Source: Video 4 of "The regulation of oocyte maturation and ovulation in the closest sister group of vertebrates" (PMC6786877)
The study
The authors isolate ovarian follicles from the ascidian Ciona intestinalis Type A (Ciona robusta), keep them in artificial seawater, and test which signals act in oocyte maturation and ovulation. A follicle contains an oocyte, test cells and follicular cells, with an outer follicular cell layer around it. The authors score the state of the germinal vesicle (the oocyte nucleus) and of the outer follicular cell layer.

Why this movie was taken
To test the role of MEK/ERK signalling. Two isolated early stage III (post-vitellogenic) follicles are shown side by side: left, untreated control; right, with 10 µM U0126, a MEK inhibitor. Stereomicroscope images on a black background, with no fluorescent marker described. Images were taken every 5 min during a 24 h incubation, at 20°C according to the methods. No scale bar is visible in the frames seen; follicles of this stage average about 214 µm across. Text labels appear over the opening frame.

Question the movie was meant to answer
Does blocking MEK change what happens to the oocyte and its surrounding layers over the incubation, and if so, how?

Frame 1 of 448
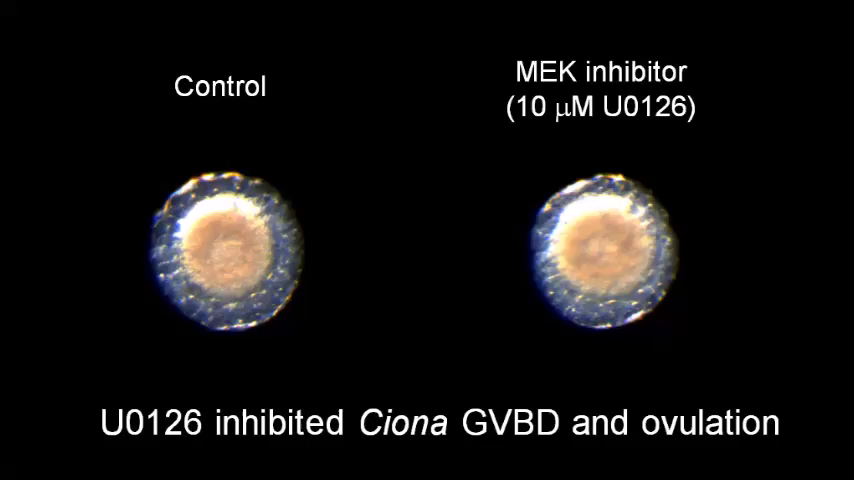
Each follicle is a meiotically arrested oocyte still enclosed by its somatic cells. The yolk-filled oocyte forms the dense, light-scattering centre. Around it lie test cells, then the vitelline coat and the inner follicular cells, all held in by a thin outer follicular layer. These layers form the broad translucent shell here, though test cells and coat cannot be told apart at this magnification.

In ascidians generally, a post-vitellogenic oocyte rests in prophase I with a large germinal vesicle. Maturation-promoting factor (Cdk1–cyclin B) then drives germinal vesicle breakdown (GVBD), and the egg goes on to metaphase I. At ovulation, the outer follicular layer opens and releases the egg with its inner follicular cells and test cells. Work in Ciona places ERK upstream of both steps, through MPF and through matrix metalloproteinases that digest the outer layer. U0126 keeps MEK from activating ERK, so it tests whether both depend on that kinase.

Both follicles now look immature and alike, with a continuous, closed rim. The paler disc inside the control oocyte is probably its intact germinal vesicle; a similar but fainter central area appears in the treated one. The caption announces the authors' conclusion, but neither event has happened yet.

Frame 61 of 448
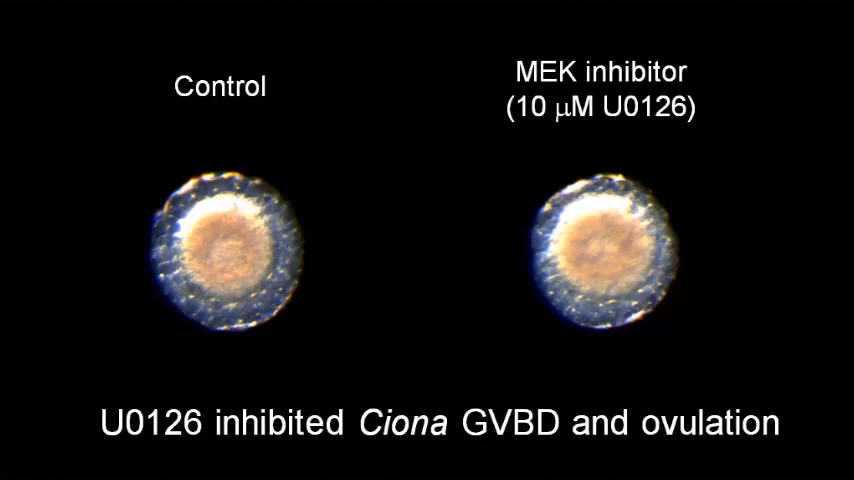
Neither follicle has visibly changed. The control oocyte keeps the pale central disc that is probably its germinal vesicle, and both outer follicular layers remain closed around their oocytes. Even the fine granular texture of the follicular shell is the same in both follicles.

That stillness should not be read as hours of meiotic arrest. A 24 h incubation sampled every 5 min gives about 289 images, yet the movie has 448 frames, and the captions are still up. The opening is therefore probably a single held image, with little or no incubation time passing. If so, these frames say nothing yet about how long ERK signalling takes to trigger GVBD or opening of the outer layer, or about whether U0126 delays either. They only confirm the matched starting state, two closed, immature-looking follicles, against which any later difference can be judged.

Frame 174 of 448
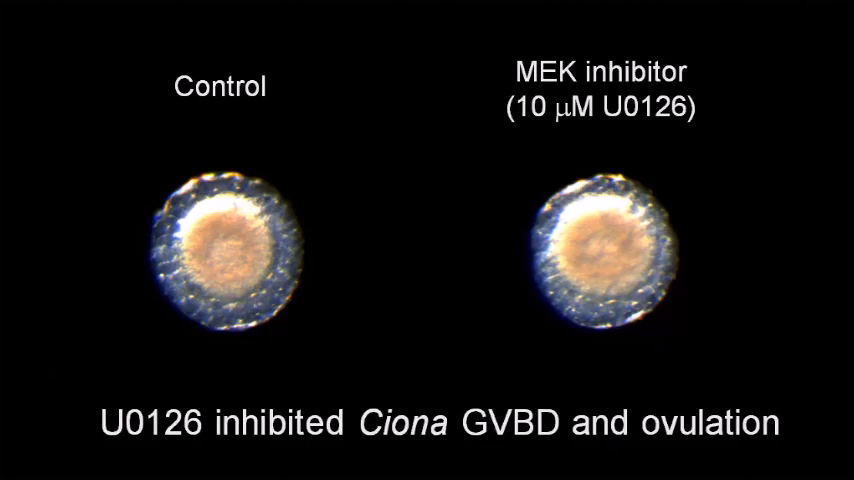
Neither follicle has visibly advanced. The control oocyte still shows the pale central disc that is probably its germinal vesicle, the treated oocyte keeps its fainter central patch, and both outer follicular layers remain closed. Even individual bright granules in the follicular shells sit in the same places. Living somatic cells would probably shift at least slightly over hours, so this supports the earlier reading of a held opening image rather than a long meiotic arrest.

About 274 frames remain, close to the roughly 289 expected from 24 h of imaging at 5 min intervals. If each remaining frame is one time point, the incubation is only now starting to play. Nothing so far shows whether MEK is needed, because the untreated follicle has not yet undergone GVBD or ovulation, and an inhibitor's effect can be judged only once its control progresses.

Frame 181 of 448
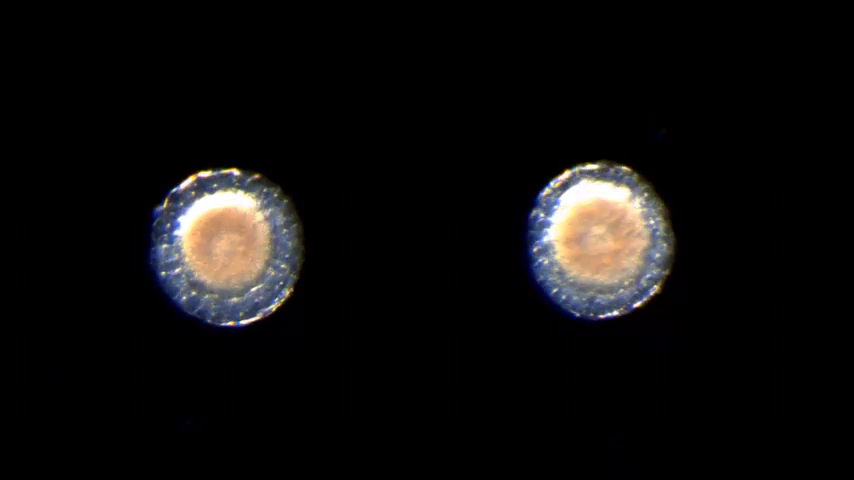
Both oocytes are still enclosed, and neither shows clear GVBD or ovulation. The outer follicular layer forms an unbroken rim around each oocyte, so the wall that ovulation must open is intact with or without MEK activity.

The captions fade and the follicles move for the first time, which supports the earlier reading that the opening was a held image and the incubation is now playing. The U0126-treated follicle shifts and its granule pattern rearranges, while the control moves only slightly. This is probably passive drift or rolling of a loose follicle in seawater, with the fade between images adding some blur, rather than a response to the inhibitor.

A pale centre persists in both oocytes, though its edge is less distinct in the control. A small tilt or focus change could do that, so it is not evidence of germinal vesicle breakdown. At 5 min per frame, at most about half an hour has passed, so MEK dependence remains untested.

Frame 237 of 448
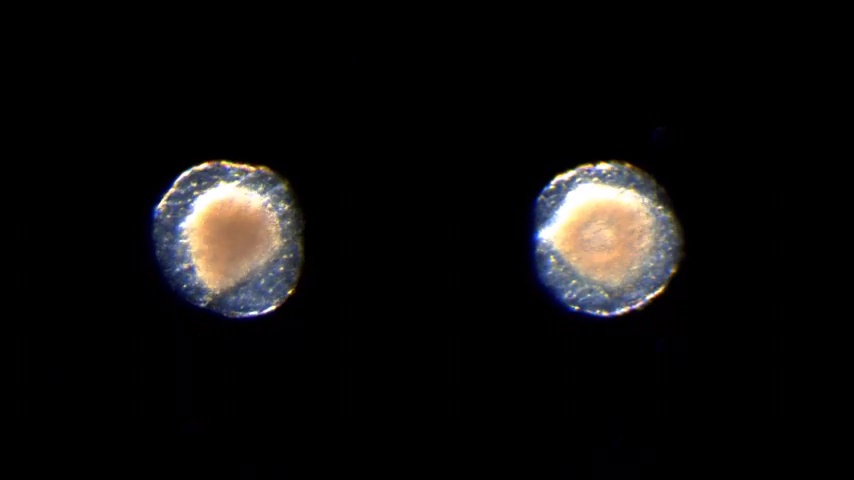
The control oocyte has probably left prophase I arrest early in this interval. Its pale central disc is still clear at about 1.3 h, fades gradually over roughly the next hour and is gone by about 2.5 h, leaving evenly dense, yolky cytoplasm whose centre stays darker to the end of the interval. This fits GVBD: MPF dismantles the nuclear envelope and lamina, so the clear nucleoplasm mixes with the yolk. Tilt or defocus is less likely, because the loss lasts for hours while the follicular granules stay visible.

The U0126-treated oocyte keeps its pale centre throughout, just over 5 h into the incubation at 5 min per frame. This is the first sign that GVBD needs MEK, presumably for ERK to activate MPF, though a delay is still possible.

Both oocytes also become angular, each tapering toward one side of its follicle. The control does so before its germinal vesicle disappears, and the treated one without losing it, so this reshaping appears to need neither GVBD nor, if the inhibitor is fully effective, MEK activity. Local attachment or cortical tension might cause it. Both outer follicular layers still enclose their oocytes, so ovulation has not begun.

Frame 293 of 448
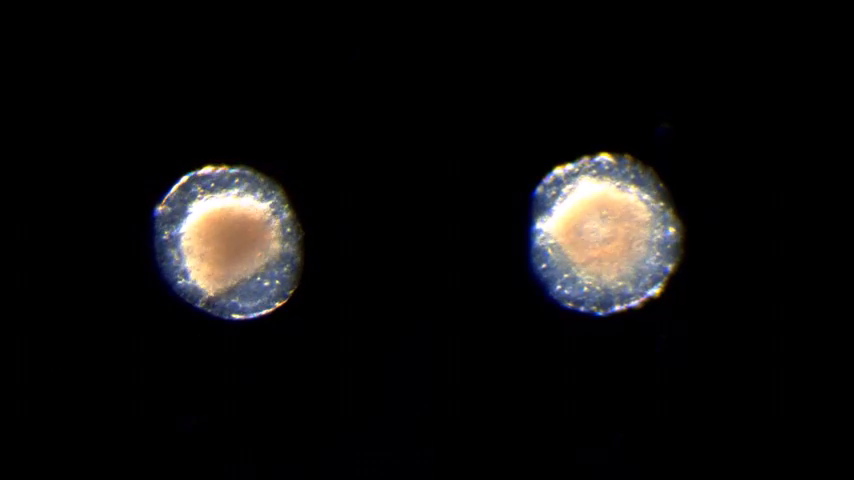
The control oocyte stays past GVBD without ovulating. Its cytoplasm remains evenly dense with no pale disc returning, which strengthens the reading of true nuclear breakdown. The outer follicular layer still encloses it, so more than 7 h already separate loss of the germinal vesicle from any ovulation. A lag is expected if ERK must also act through matrix metalloproteinases to digest that layer, but these frames cannot show enzyme activity.

The U0126-treated oocyte keeps its pale centre to nearly 10 h, at 5 min per frame. That makes a short delay less likely and a sustained prophase I block more likely.

The treated follicle's surface also gradually becomes scalloped, and its projected area grows by about 7%, while the control's rim stays smoother and its area shrinks slightly. Cells at its periphery are probably rounding or bulging, from swelling, weakened adhesion or stress. This is not ovulation, because the oocyte remains enclosed. Nor need it be a drug effect: in another movie of this study, an untreated follicle that never undergoes GVBD or ovulates also expands, by about 11% over the incubation.

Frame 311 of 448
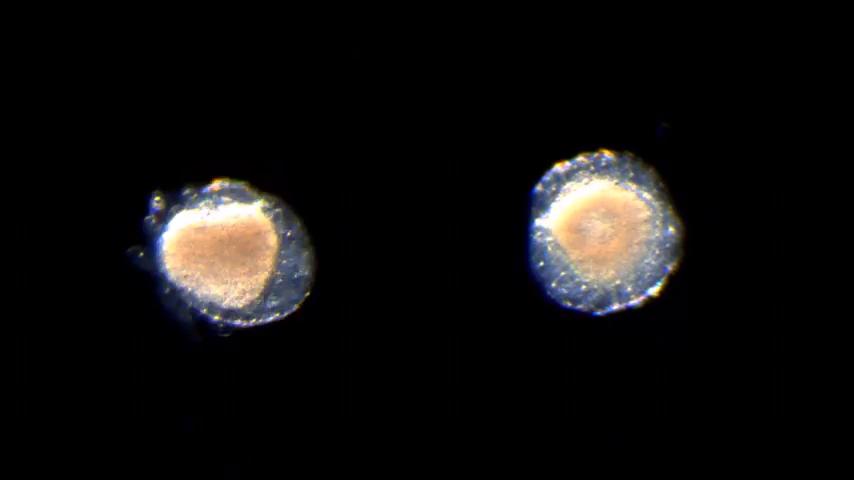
The control follicle is starting to ovulate. Its outer follicular layer stays closed for most of the interval, then a small irregularity appears at the rim beside the oocyte's tapered corner. Within about 15 min the layer has opened on that side, the oocyte has moved into the gap, and rounded, translucent cells project around it. These are probably inner follicular cells unfolding outside the egg, though fragments of the outer layer are possible. Translucent material still encloses the opposite side, so release is incomplete. Two other follicles filmed in this study also leave at the end toward which their oocyte tapers, so the taper may mark where the layer will give way.

At 5 min per frame, this begins at about 11 h, some 8.5–9 h after the germinal vesicle disappeared. Hours of quiet followed by sudden opening fit slow weakening of the layer, presumably by metalloproteinases, until it gives way at one spot. Stored tension or pressure may then push the egg out; proteolysis and force are not visible here.

The U0126-treated follicle stays closed, with its pale centre and scalloped rim unchanged. With the control now ovulating, this points to a MEK requirement for both steps, although delayed ovulation remains possible.

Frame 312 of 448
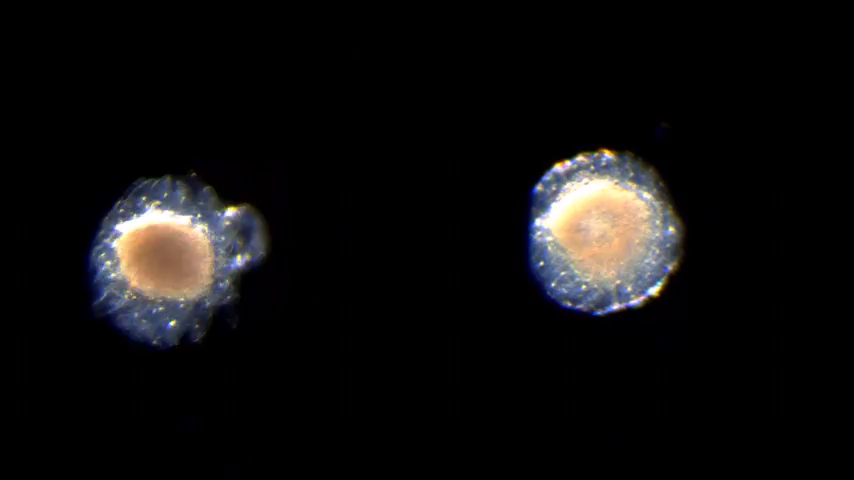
The control follicle has ovulated. Within one 5 min interval, the egg moves almost entirely out of its outer follicular layer. Elongated, translucent cells now radiate around it, which supports the earlier reading that the first projecting cells were inner follicular cells unfolding once freed from confinement. The small hollow sac still touching one side is probably the emptied outer layer, shrunken and folded; another untreated follicle filmed in this study leaves a similar small remnant as its egg comes free.

After roughly 9 h between GVBD and opening, this fast exit suggests that slow weakening leads to a mechanical release. The sac is far smaller than the shell that held the egg, so the layer was probably under elastic or contractile tension and helped expel the egg as it recoiled. The egg also becomes rounder and covers less area, probably because it is no longer squeezed or has turned, rather than because it lost volume.

The U0126-treated follicle is unchanged: its rim is closed and the pale centre, probably the germinal vesicle, persists.

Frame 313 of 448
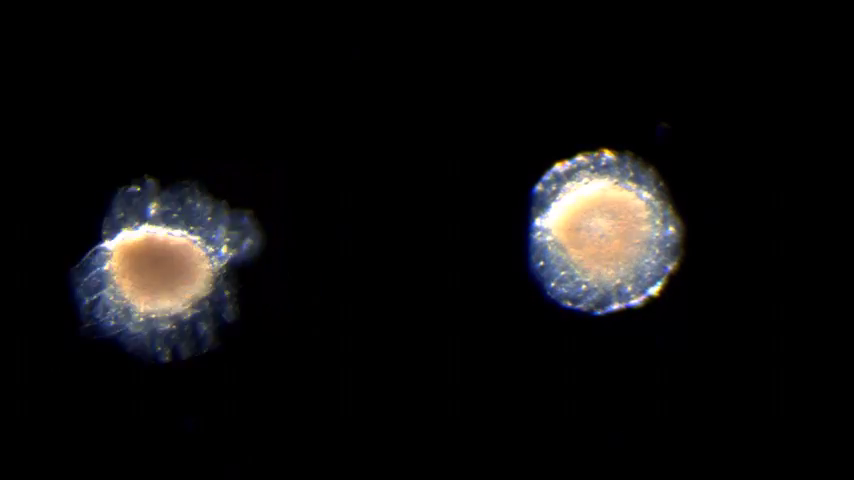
The control egg's inner follicular cells keep unfolding now that the outer layer no longer compresses them. Within 5 min their ring separates into broad, blade-like projections, with deep gaps between some groups, while their bases stay attached around the egg. This strengthens the view that they are intact inner follicular cells rather than torn pieces of the outer layer. In *Ciona* generally, these long, vacuolated cells remain on the vitelline coat after spawning and are thought to aid flotation and sperm interaction. Such rapid spreading probably reflects elastic release and fanning out, perhaps with some swelling, rather than new growth.

The egg shifts slightly away from the emptied sac, which looks smaller and loses its clear hollow. The sac may still be collapsing, though turning or defocus could contribute. The egg's evenly dense cytoplasm still fits completed GVBD.

The U0126-treated follicle remains closed around an oocyte with a pale centre, so the contrast with the control persists.

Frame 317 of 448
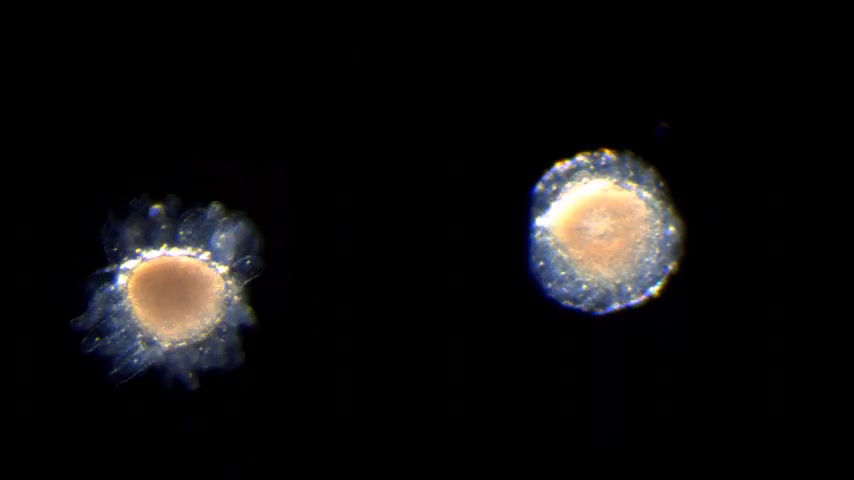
The ovulated control egg's inner follicular cells continue to separate and extend outward over about 20 min, so its once-lobed covering becomes a more even corona of tapering projections. The change is gradual, unlike the abrupt expulsion. Freed cells are probably relaxing from their compressed state, perhaps with some swelling, while their bases remain anchored to the vitelline coat.

The egg drifts and its outline turns from a wide oval to a rounded form tapered on one side. Rolling or cortical relaxation could explain this, so it is not evidence of a meiotic step. Its dense cytoplasm still shows no pale disc. The emptied outer layer persists beside it as a translucent lobe, now overlapped by neighbouring follicular cells; it stays close to where the egg left it while the egg moves away, as expected of a separate remnant rather than a cluster of anchored cells.

The U0126-treated follicle stays closed with its pale centre nearly 12 h into incubation, so neither step has visibly caught up with the control.

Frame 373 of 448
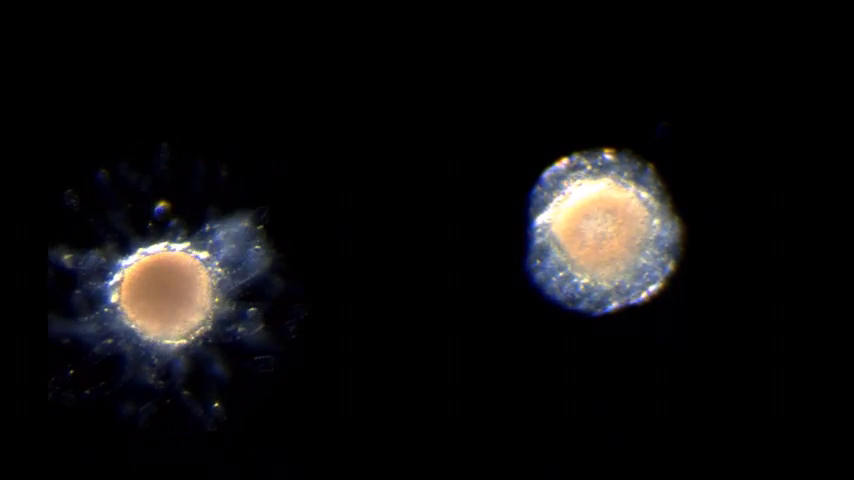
The ovulated control egg slowly remodels over about 4.7 h. Its inner follicular cells lengthen and separate, turning a compact corona into long, sparse rays with their bases still around the egg; the longest now reach about 40% further out than at the start. Spreading for hours after release is too slow for elastic recoil alone, which makes continued swelling or active cell elongation more likely. The rays also grow fainter, probably because the cells are thinner, more vacuolated or out of focus; loss of some cells is possible.

The egg loses its taper and becomes nearly spherical, most of the change coming in the first 2–3 h. Its cortex is probably relaxing after confinement, although rolling could contribute. The oocyte still inside the treated follicle keeps its angular outline, which fits attachment or confinement shaping it.

That treated oocyte also keeps its pale centre and closed outer layer at about 16.5 h, some 14 h after control GVBD and 5 h after control ovulation. This strengthens the case for sustained block of both steps over a brief delay.

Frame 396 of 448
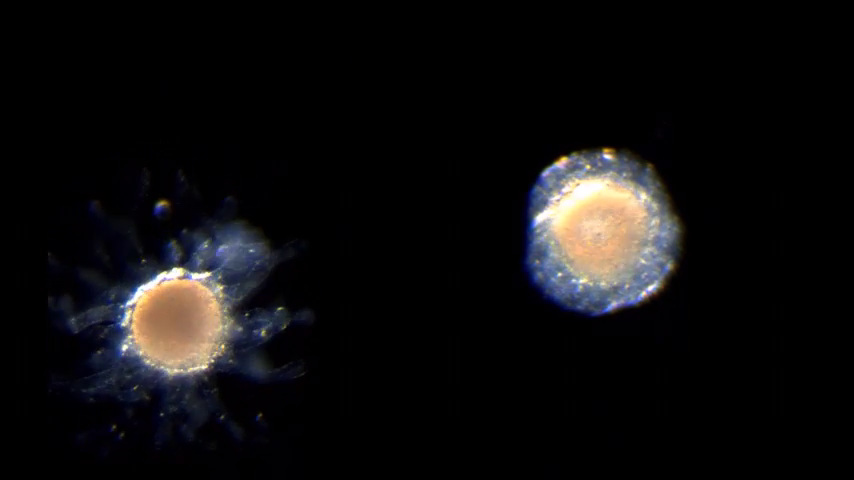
The ovulated control egg now seems largely settled, with no further meiotic step visible over about 1.9 h. It stays nearly spherical and evenly dense, as expected if it is holding after GVBD; in ascidians generally, eggs wait at metaphase I for fertilisation, but no spindle can be seen here. Its inner follicular cells remain as long rays, and several now show a thin outline around a clear interior, which fits highly vacuolated cells, though better focus probably helps reveal it.

The egg drifts away from the translucent lobe, which barely moves. This further supports the lobe being a separate remnant, probably the emptied outer layer, rather than a cluster of anchored follicular cells.

At about 18.4 h the U0126-treated follicle is still closed. Its oocyte keeps the same angular outline and an equally distinct pale centre, so neither GVBD nor the rounding seen in the freed egg has begun, and the block appears to hold. The contrast still fits confinement or attachment shaping the enclosed oocyte.

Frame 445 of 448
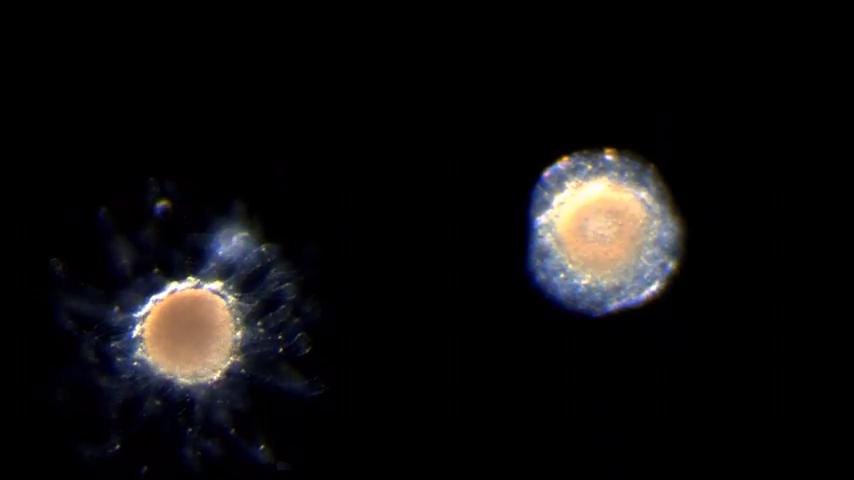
The control egg has reached a nearly stable state and holds it for about 4 h. It stays spherical and evenly dense, compatible with arrest after GVBD, probably at metaphase I, though no spindle is visible. Its inner follicular cells remain anchored as long rays with thin walls and clear interiors. The longest rays end up roughly a fifth further out, so slow spreading probably continues, although drift, rolling and focus changes also alter their pattern. The neighbouring translucent lobe becomes more compact while staying nearly fixed as the egg drifts, which again fits a separate remnant, probably the emptied outer layer.

At about 22.5 h, the U0126-treated oocyte still has a pale centre, probably its germinal vesicle, inside a closed outer layer, and its outline is still angular. The follicle shows no gross disintegration, making obvious tissue collapse an unlikely reason for the block. This pair supports a MEK requirement for both GVBD and ovulation, but cannot tell whether ovulation needs ERK directly or fails because maturation did, nor exclude subtler toxicity.

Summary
Each follicle starts as an oocyte probably held in prophase I, with its somatic layers closed around it. The opening images are held; taking later frames as 5 min apart, the control oocyte's pale central disc, probably its germinal vesicle, fades from about 1.3 h and is gone by about 2.5 h (near frame 205). This fits GVBD, known from other work to be driven by MPF downstream of ERK. The outer follicular layer stays closed for some 8.5–9 h more, then opens on one side at about 11 h (frames 307–311), beside the oocyte's tapered corner, and the egg leaves almost entirely within the next 5 min. The long wait and fast exit suggest slow weakening of the layer, presumably by metalloproteinases, followed by mechanical release. The wait is not fixed: another untreated follicle of this study goes from GVBD to release in roughly an hour. The freed inner follicular cells fan out within minutes, then lengthen over at least 5 h, while the egg becomes nearly spherical and remains evenly dense. The U0126-treated oocyte keeps its pale centre and closed outer layer to the last image, about 22.5 h (frame 445).

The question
Yes: with MEK inhibited, neither GVBD nor ovulation is evident, while the control completes both. For this pair the contrast is clear. Frames 1 and 181 show similar starting states, frames 190–205 the control's loss of its pale disc, frames 311–313 its ovulation, and frame 445 the treated follicle still closed around a pale-centred oocyte.

The movie answers the mechanism only partly. It cannot show whether ovulation needs ERK directly or fails because maturation failed. Other work in Ciona favours a separate branch: an MMP inhibitor lowers ovulation without altering GVBD [PMC8149874], and MEK-inhibited follicles express less CiMmp2/9/13 [PMC8936170]. ERK, MPF and protease activity are not visible, the germinal vesicle is inferred from contrast, and one follicle per condition cannot exclude variation, off-target effects or subtle toxicity. The treated follicle's slight expansion is not evidence of toxicity, since an untreated, unovulated follicle in another movie of the study also expands.

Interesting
1. The control's inner follicular cells keep lengthening for hours after release. Confinement may hold back a swelling or elongation programme; ascidian follicle cells are vacuolated and keep eggs afloat [PMC9265791]. I am fairly sure of the spreading, less of its cause. Remove outer layers manually from immature follicles and measure cell volume with vacuole dyes, altered osmolarity or actin inhibitors.

2. The egg escapes within minutes, and the remnant is far smaller than the original shell. The outer layer may be tensed and help expel the egg. Confidence is moderate: the remnant stays in place as the egg drifts off, and other follicles in the study leave a similar one, but force is not measured. Label the outer cells, cut the layer by laser before ovulation and measure recoil, with and without myosin inhibition.

3. Both oocytes become angular inside their follicles before or without GVBD, so cortical tension or local attachment may act independently of MEK. The control's layer opens beside its tapered corner, so the taper may mark the future exit; the treated oocyte stays angular without any opening, so taper alone is not enough. The shape change is clear, its cause is not. Image labelled membrane and actin in many follicles, and perturb contractility or adhesion.

